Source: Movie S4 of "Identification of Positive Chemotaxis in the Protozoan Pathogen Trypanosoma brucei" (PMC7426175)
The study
The authors grow procyclic-form (tsetse midgut stage) T. brucei 29-13 on semisolid 0.4% agarose. There the parasites show social motility, moving outward in groups as radial projections from the inoculation site. The authors examine how these groups behave when other cells or samples share the plate.

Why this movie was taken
It is an additional time-lapse of T. brucei sharing a plate with live E. coli (DH5α); other plates carry T. brucei alone. There is a single view of a whole petri dish (nominally 100 mm), without fluorescent markers, over a light box. The plate is upside-down and imaged from its bottom side, so curvature is mirrored relative to a view from above. Nothing is labelled; from its appearance, the left spot ringed by small marks is presumably T. brucei and the right smooth disc E. coli. One still was taken every 30 min, starting 24 h after plating, with playback at 10 frames/s. No printed clock or scale bar.

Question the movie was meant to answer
How do the parasite groups move over time on a plate that also carries a bacterial colony?

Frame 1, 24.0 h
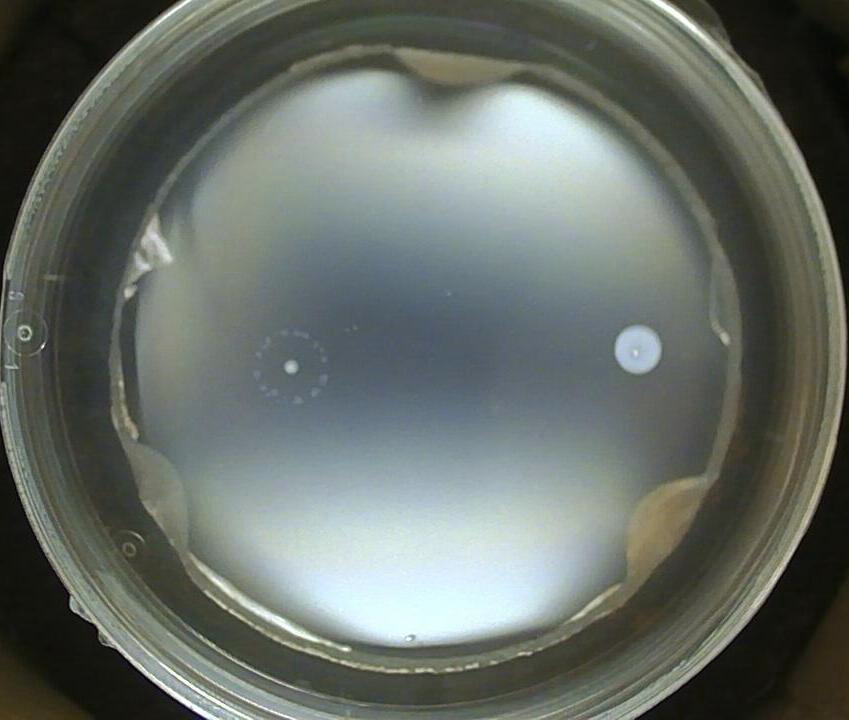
Two microbes share one agarose surface and probably affect each other through what diffuses between them. Procyclic *T. brucei* swim by beating a flagellum attached along the cell body. On semisolid agarose, cells in the thin surface fluid gather into groups that, in other work, move outward as radial projections, fed by division and by cells moving out from behind. Individual trypanosomes are far too small to resolve here, so each visible mark must be a dense group. *E. coli* DH5α grows as a colony, consuming nutrients and releasing metabolites that could form a gradient across the gel. The experiment asks whether the parasite groups keep radiating evenly or change course or speed with respect to the bacteria.

At 24 h the parasites are at an early stage: discrete groups ring the inoculation site about 4 mm out (judged from the dish size), with no long projections yet. This ring probably marks the edge of the original drop, where cells collect before advancing. It is roughly symmetrical, so no directional bias is evident. A few specks outside it could be stray parasites or splash. The bacteria already form a dense, smooth-edged colony some 4 cm away, so any long-range cue has had a day to start spreading.

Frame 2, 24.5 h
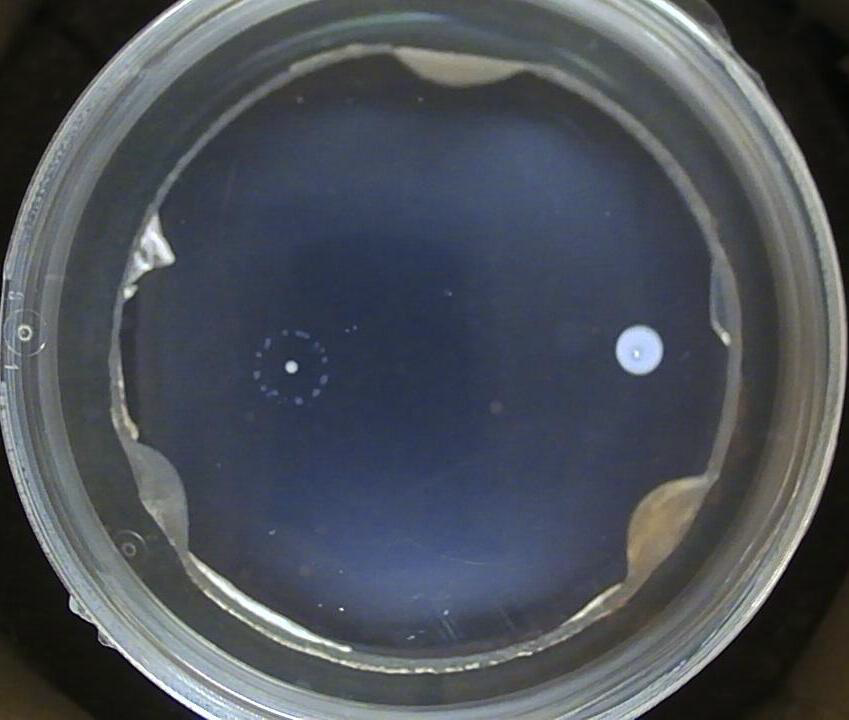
The parasite groups made no resolvable advance in this half hour. The clearer view comes from the loss of haze over the plate, probably condensation, and from changed lighting, so the sharper contrast is not evidence that the groups became denser. About a dozen unequal clusters still sit at the same distance from the centre, with gaps between them. The parasites have therefore already separated into discrete groups rather than forming one continuous front. Local differences in cell number or surface wetness probably decide where each one gathers.

Any movement was less than about 0.3 mm, which does not rule out slow spreading: groups limited by cell supply and surface fluid could creep this little in 30 min. The side facing the bacteria is neither ahead of nor behind the rest, and the specks outside the ring stayed put. The *E. coli* colony is also essentially unchanged, so no response to it is detectable yet.

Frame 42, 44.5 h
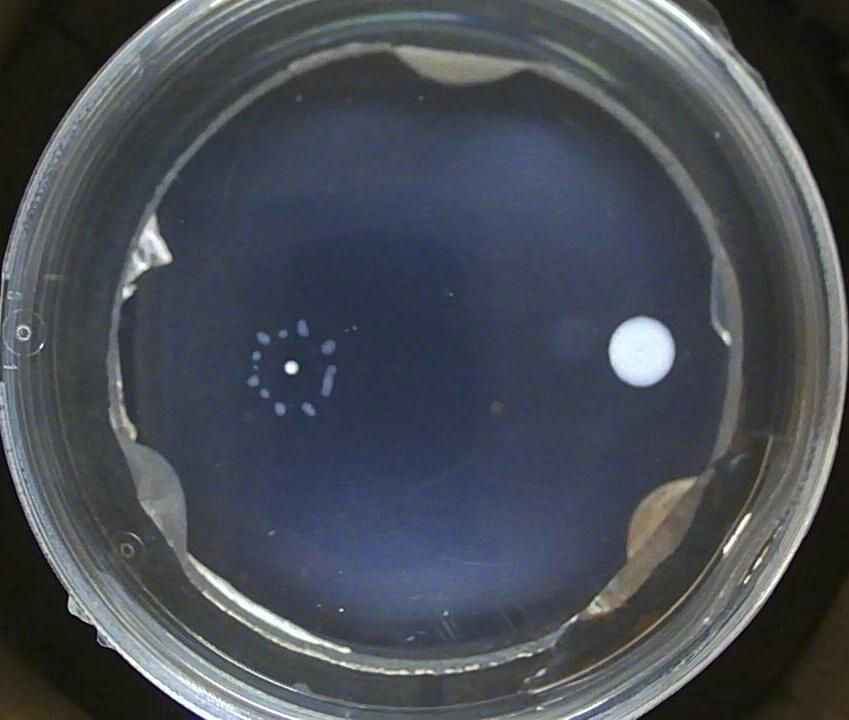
The parasites have begun moving off the ring, and their groups are becoming larger and more distinct before any long projections form. Many small clusters have thickened into about ten short, rounded lobes. The groups grow larger and merge first, with the clearest outward displacement late in the interval. The leading lobes are now roughly 5 mm from the inoculation centre, an advance of about 1 mm at most in 20 h, while others have barely moved. Division and cell recruitment probably enlarge each group until it can push outward through the surface fluid, but single cells are not resolved.

On the side facing the bacteria, neighbouring groups fuse into an elongated patch that stays along the ring. That side is not clearly ahead or behind, so there is still no convincing directional response.

The *E. coli* colony widens steadily from about 5.5 to 8 mm and becomes more opaque, as expected of continued growth. Any diffusible signal it makes is probably strengthening.

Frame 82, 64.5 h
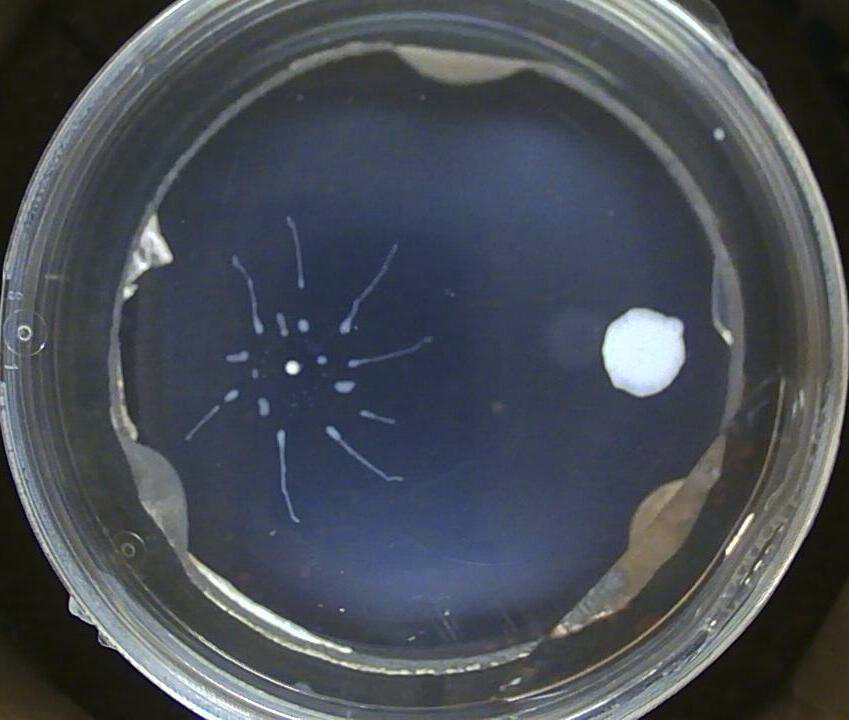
The parasites have switched from massing to sustained social motility: the leading groups now run out as slender radial projections. They accelerate until about 54 h, then hold roughly 0.8 mm/h, so the longest reach 18–19 mm from the inoculation centre. The thick rear of each projection also leaves the ring, which weakens my earlier picture of steady supply from behind. Division and cell movement within each detached group probably sustain the advance.

The fused patch facing the bacteria does not last; it splits into separate groups that spread apart. Projections stay apart while stubby groups between them lag, consistent with the mutual avoidance known from other work (PMC2813273), though nutrient depletion or low cell number could also hold them back.

The bacteria-facing projection, about 17 mm out, does not lead. Most projections bend gently to the same hand, as they do on this study's parasite-only plates, so a bend alone is no sign of a response to bacteria. Groups directly opposite are shorter, only weak evidence of attraction. *E. coli* has widened to roughly 10 mm with a bulging edge, still some 2 cm from the nearest tip.

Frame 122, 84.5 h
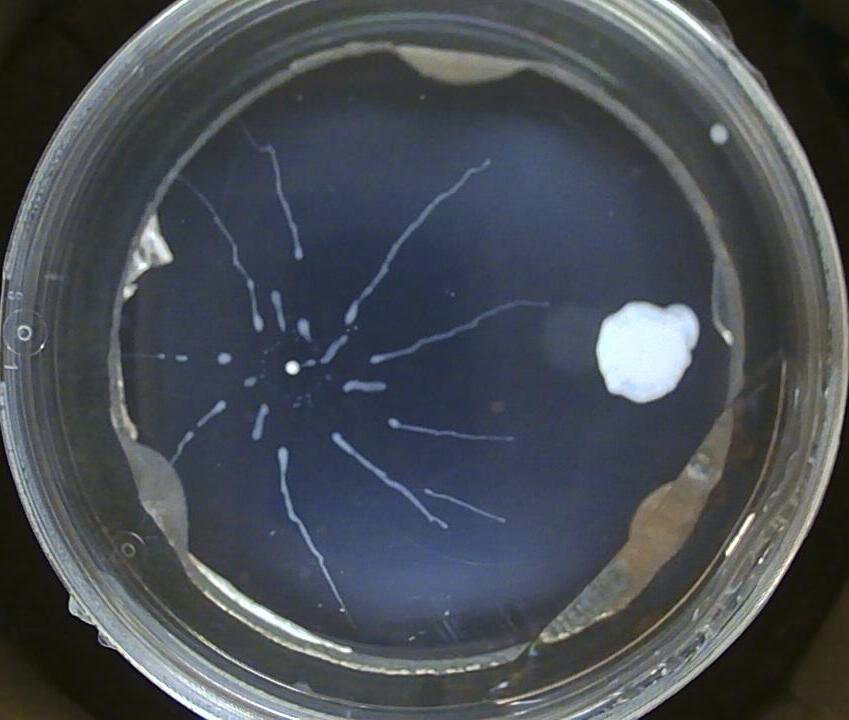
The trypanosome groups keep advancing steadily and thin as they go, because their tips outrun the dense rears: leading tips cover about 14 mm at roughly 0.7 mm/h, while the rears on the bacteria-facing side creep 3–4 mm. Division within each column probably offsets the stretching only partly.

One projection between the bacteria and the lower rim separates at a kink at about 71–75 h. Its front continues outward and the part behind forms its own tip, moving almost as fast, so a trailing group can lead itself.

Attraction to *E. coli* remains unproven. The bacteria-facing projection veers off the direct line, then flattens late, ending about 7 mm from the colony. Its neighbour bends toward that side, but parasite-only plates show the same hand of bending. The two advance no faster than the longest projection, and the once-stubby group directly opposite has now run out past the edge of the lit window, weakening my earlier hint. Inner groups lengthen into vacated space, perhaps released from neighbours' avoidance.

*E. coli* grows slowly on all sides, fastest at its far-side bulge.

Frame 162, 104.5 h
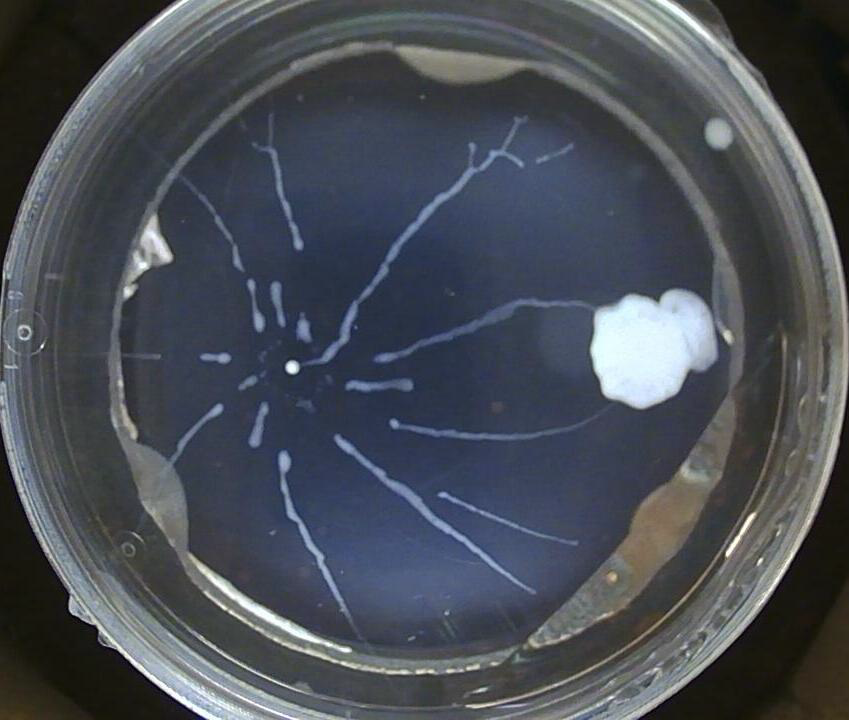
Two trypanosome groups now turn toward *E. coli* and reach its colony, the strongest sign of attraction so far. The upper bacteria-facing projection flattens, dips toward the colony, speeds up to about 1 mm/h and touches its edge as a faint thread by about 91 h. Its neighbour on the other side bends inward; its tip rises from about 0.7 to over 1 mm/h at 94.5–98 h and arrives around 100–101 h. Columns on this study's parasite-only plates mostly curve to one hand. The neighbour's bend has that hand, but the upper projection turns against it, so habitual curving cannot explain both. The parasites probably follow a diffusible bacterial cue, perhaps a metabolite or pH: in other work procyclic forms move toward alkali (PMC8807625). Farther groups keep their outward course, consistent with a short-range gradient.

The longest projection swings briefly toward the bacterial side, veers outward again, then branches from about 98 h, and the front of one branch detaches. Tips can evidently split into new leaders; a parasite-only plate shows branching too, so this needs no bacteria. A trailing group joins its rear, so avoidance is not absolute.

The colony shows no clearing after contact. Its far-side bulge, already growing beforehand, keeps spreading.

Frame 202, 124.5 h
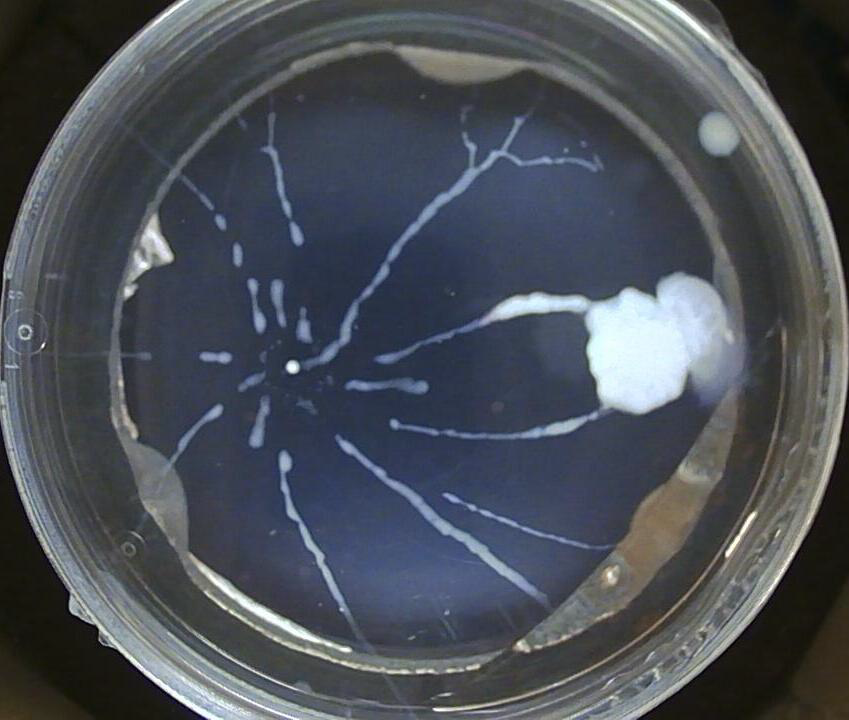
The contact is now changing the parasite tracks themselves: *E. coli* probably enters the trypanosome columns and multiplies there. The upper column is still thin at 108 h, turns patchy and opaque by 111 h over a stretch up to about 9 mm inward from near the colony, then becomes a thick band as dense-looking as the colony. The band's inner boundary retreats about 4 mm toward the inoculation site from 114.5 to 124.5 h. The lower column follows at about 118–121 h, first at scattered spots several millimetres from the colony, while its last 2–4 mm stay a thin neck. Each change comes roughly 17–20 h after contact, and columns that never touched stay faint, so contact is the likely trigger. Opacity that begins inside a column suggests bacteria are carried in, perhaps by flagellar currents in its fluid, before visible growth; crowding or death of trypanosomes could also add opacity.

Elsewhere the columns nearest the lower rim slow to about half their earlier speed, while several groups pass beyond the lit window, where they are harder to follow. One column breaks into beads, which also happens on a parasite-only plate. Scattered groups beyond the longest projection link into a side branch. The colony's far-side bulge spreads outward as a thin film.

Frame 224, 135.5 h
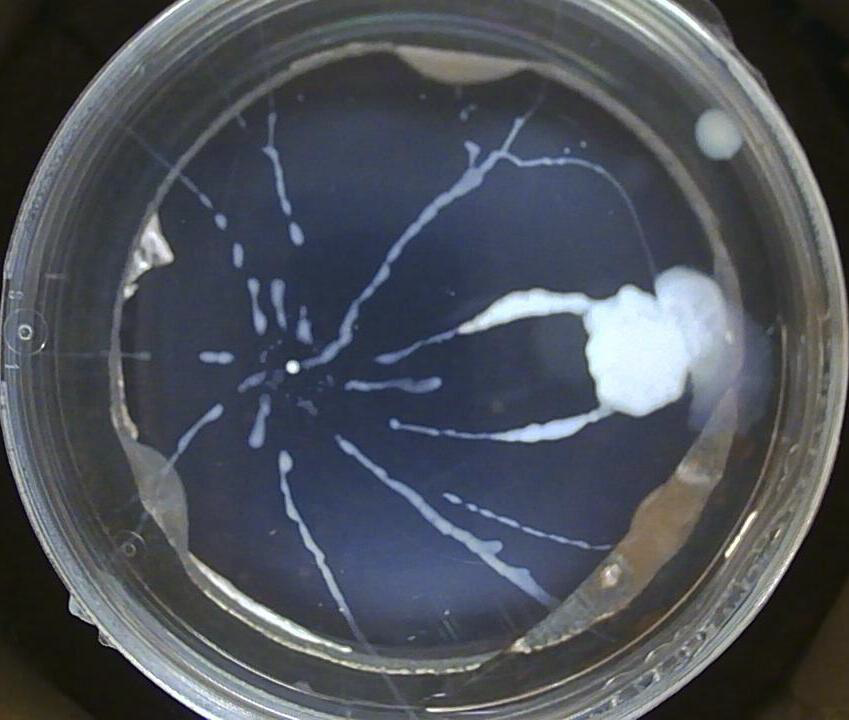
A third trypanosome column turns toward *E. coli* and reaches it, now from another side, which strengthens the case for attraction. The side branch of the longest projection abandons its outward course and curves almost a right angle over about 15 mm, meeting the colony's bulge by about 133.5 h. Its tip speeds up from roughly 0.6 to about 2.5 mm/h and draws into a thread, probably because cells advance faster than division can replace them. Acceleration well before contact fits a steepening diffusible gradient, though wetter gel near the colony could also help. This corrects my short-range gradient: the cue now probably reaches at least 1.5 cm.

The opaque bands extend another 3–5 mm toward the inoculation site along the two older columns, as expected if bacteria spread along them. The new thread has not thickened, consistent with the earlier delay. The central group, about 2 cm from the colony, barely advances, so cell supply or distance may limit its response.

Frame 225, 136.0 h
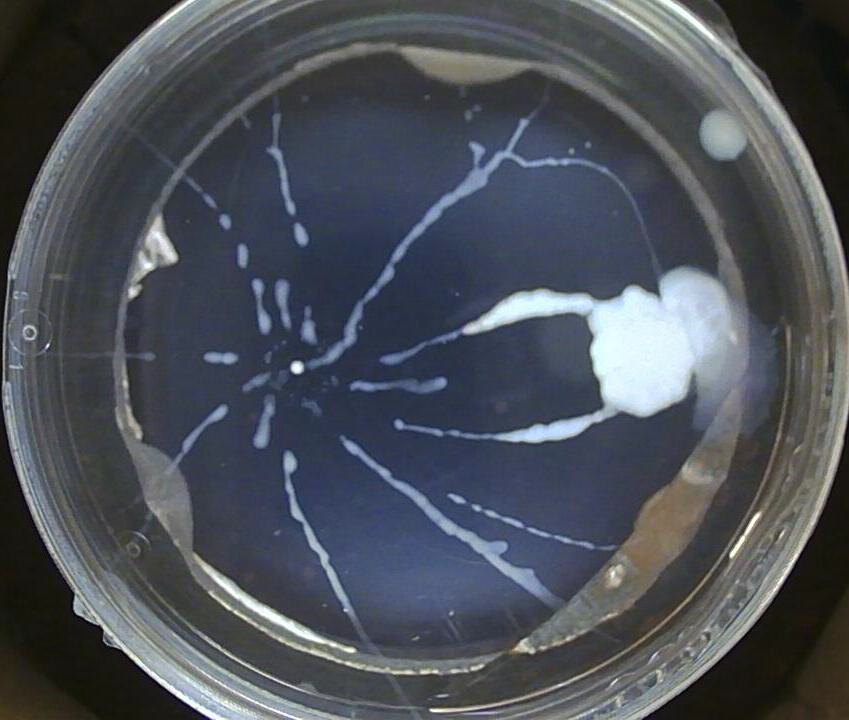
The trypanosome groups and *E. coli* made no resolvable progress in this half hour. The whole plate shifted by about half a millimetre, carrying the inoculation site, columns and colony together, so this is not migration toward the bacteria. Relative to the plate, the central group's tip and the inner ends of both opaque bands stayed within about 0.3 mm of where they were. At their recent pace of roughly 0.3–0.4 mm/h, the bands would have moved only about 0.2 mm, so bacterial spread along the columns may be continuing unseen.

The newest thread still joins the colony's bulge and remains thin about 2.5 h after contact. That is too early to test whether contact triggers thickening, since the first two columns took 17–20 h. The colony shows no clearing where parasites meet it, giving no sign that they are consuming or killing the bacteria at a visible scale.

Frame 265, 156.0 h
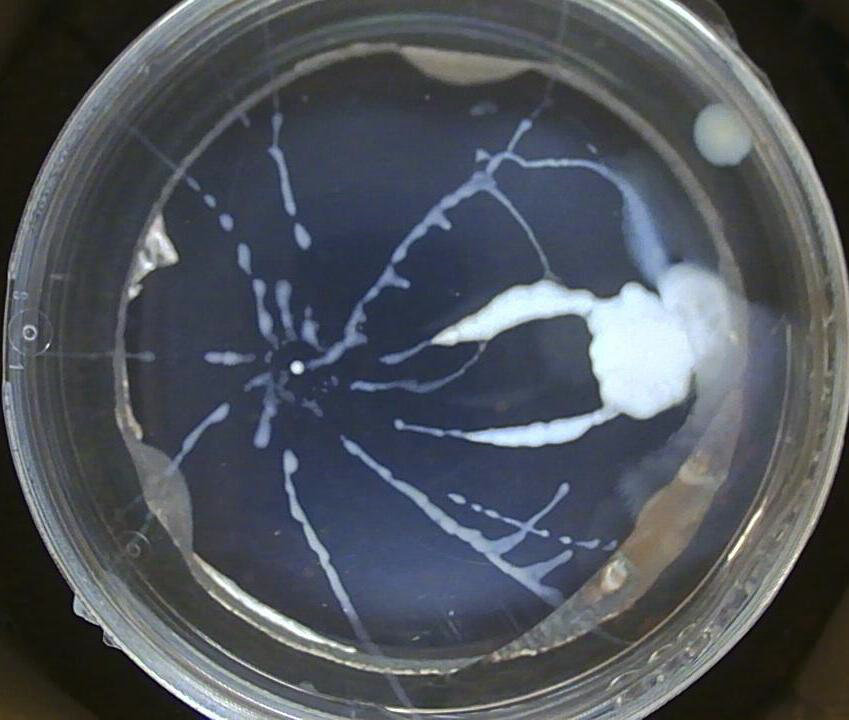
The trypanosomes now head for the nearest bacteria-rich material rather than for the original colony, which fits *E. coli* living in the opaque bands and giving off the attractant there. The central group stops lagging: it bends sideways into the upper band, thinning as it speeds up, and arrives by 146 h. A new branch from the longest projection streaks 8–9 mm to the same band between 146 and 149.5 h, roughly 2.5 mm/h, again accelerating near its target. Buds sprout mainly on the bacteria-facing flanks of columns, which are opposite flanks above and below the colony, so the columns' usual one-handed bending does not explain them. One branch from the lower projection crosses a beaded column toward the spreading bacterial film, so the cue probably overrides mutual avoidance.

The third thread flares at its colony end by about 139.5 h, then becomes a hazy wedge about 1 cm long. Starting at the colony supports bacterial backflow, but onset within about 6 h corrects my 17–20 h delay; the bulge's thin film may spread more readily. The older bands creep another 4–5 mm inward. Far-side groups change little.

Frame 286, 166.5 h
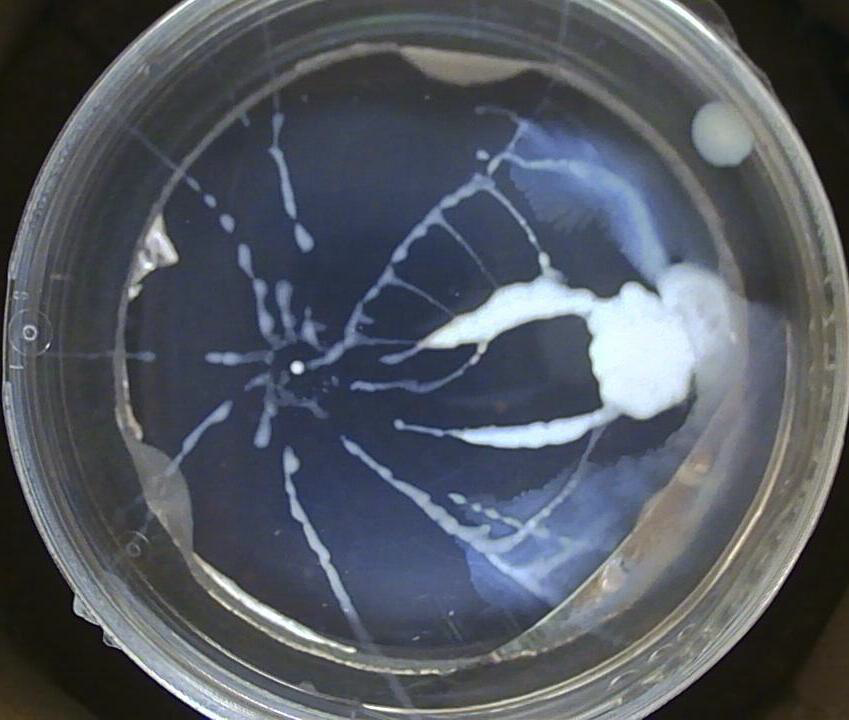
The trypanosomes keep turning side buds into new leaders: three buds along the longest projection's bacteria-facing flank grow into thin threads that reach or nearly reach the upper band by 165 h, like rungs of a ladder. The lower projection's crossing branch bypasses the bacterial film and joins the colony at the base of the lower band by about 161 h, correcting my guess at its target. Its tip speeds from about 1.4 to over 2 mm/h, again as expected for a steepening cue.

*E. coli* meanwhile spreads beyond the parasite tracks. Its film crosses open gel at roughly 1.5 mm/h and engulfs the lower columns, while haze fans out from the third thread with a feathery edge. Such speed suggests swarming or flow in surface fluid rather than growth alone. Columns blur under the film; masking or parasite dispersal could explain this.

Near the upper band, the two threads that arrived at 146–149.5 h turn beaded and opaque, supporting bacterial backflow. Far-side groups barely change.

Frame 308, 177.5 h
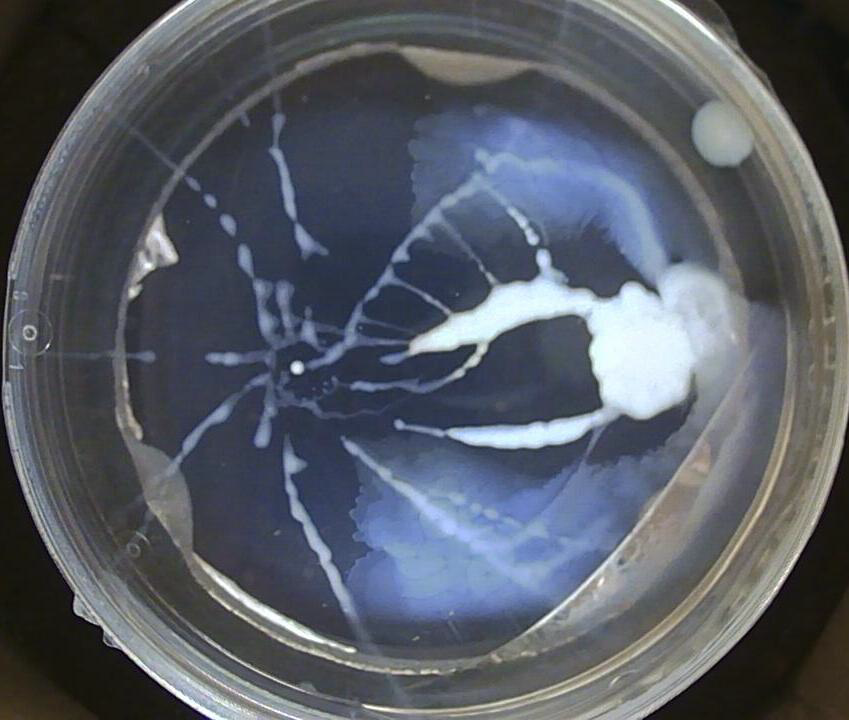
The bacterial film, presumably *E. coli*, now spreads mainly over open gel. Its lower front advances about 13 mm at roughly 1.2 mm/h and the upper about 11 mm, while the opaque bands creep inward only about 1 mm. Film movement is therefore probably swarming or surface-fluid flow, rather than the slow growth that fills columns; a motile variant or contaminant is possible. Scalloped lobes lead, then thicken behind. Film also reaches the inner end of the lower column, supporting a wet path. That column persists as a ridge, so masking explains some earlier blurring, though the crossing branch fades.

The trypanosomes' response now includes farther groups. A thin, winding thread leaves the inoculation site toward the bacteria-rich side at about 1 mm/h, and stalled columns sprout bacteria-facing buds at their inner ends, so the cue probably reaches farther as its sources spread. The ladder's rungs become opaque first near the upper band within about 12 h of arrival, consistent with backflow.

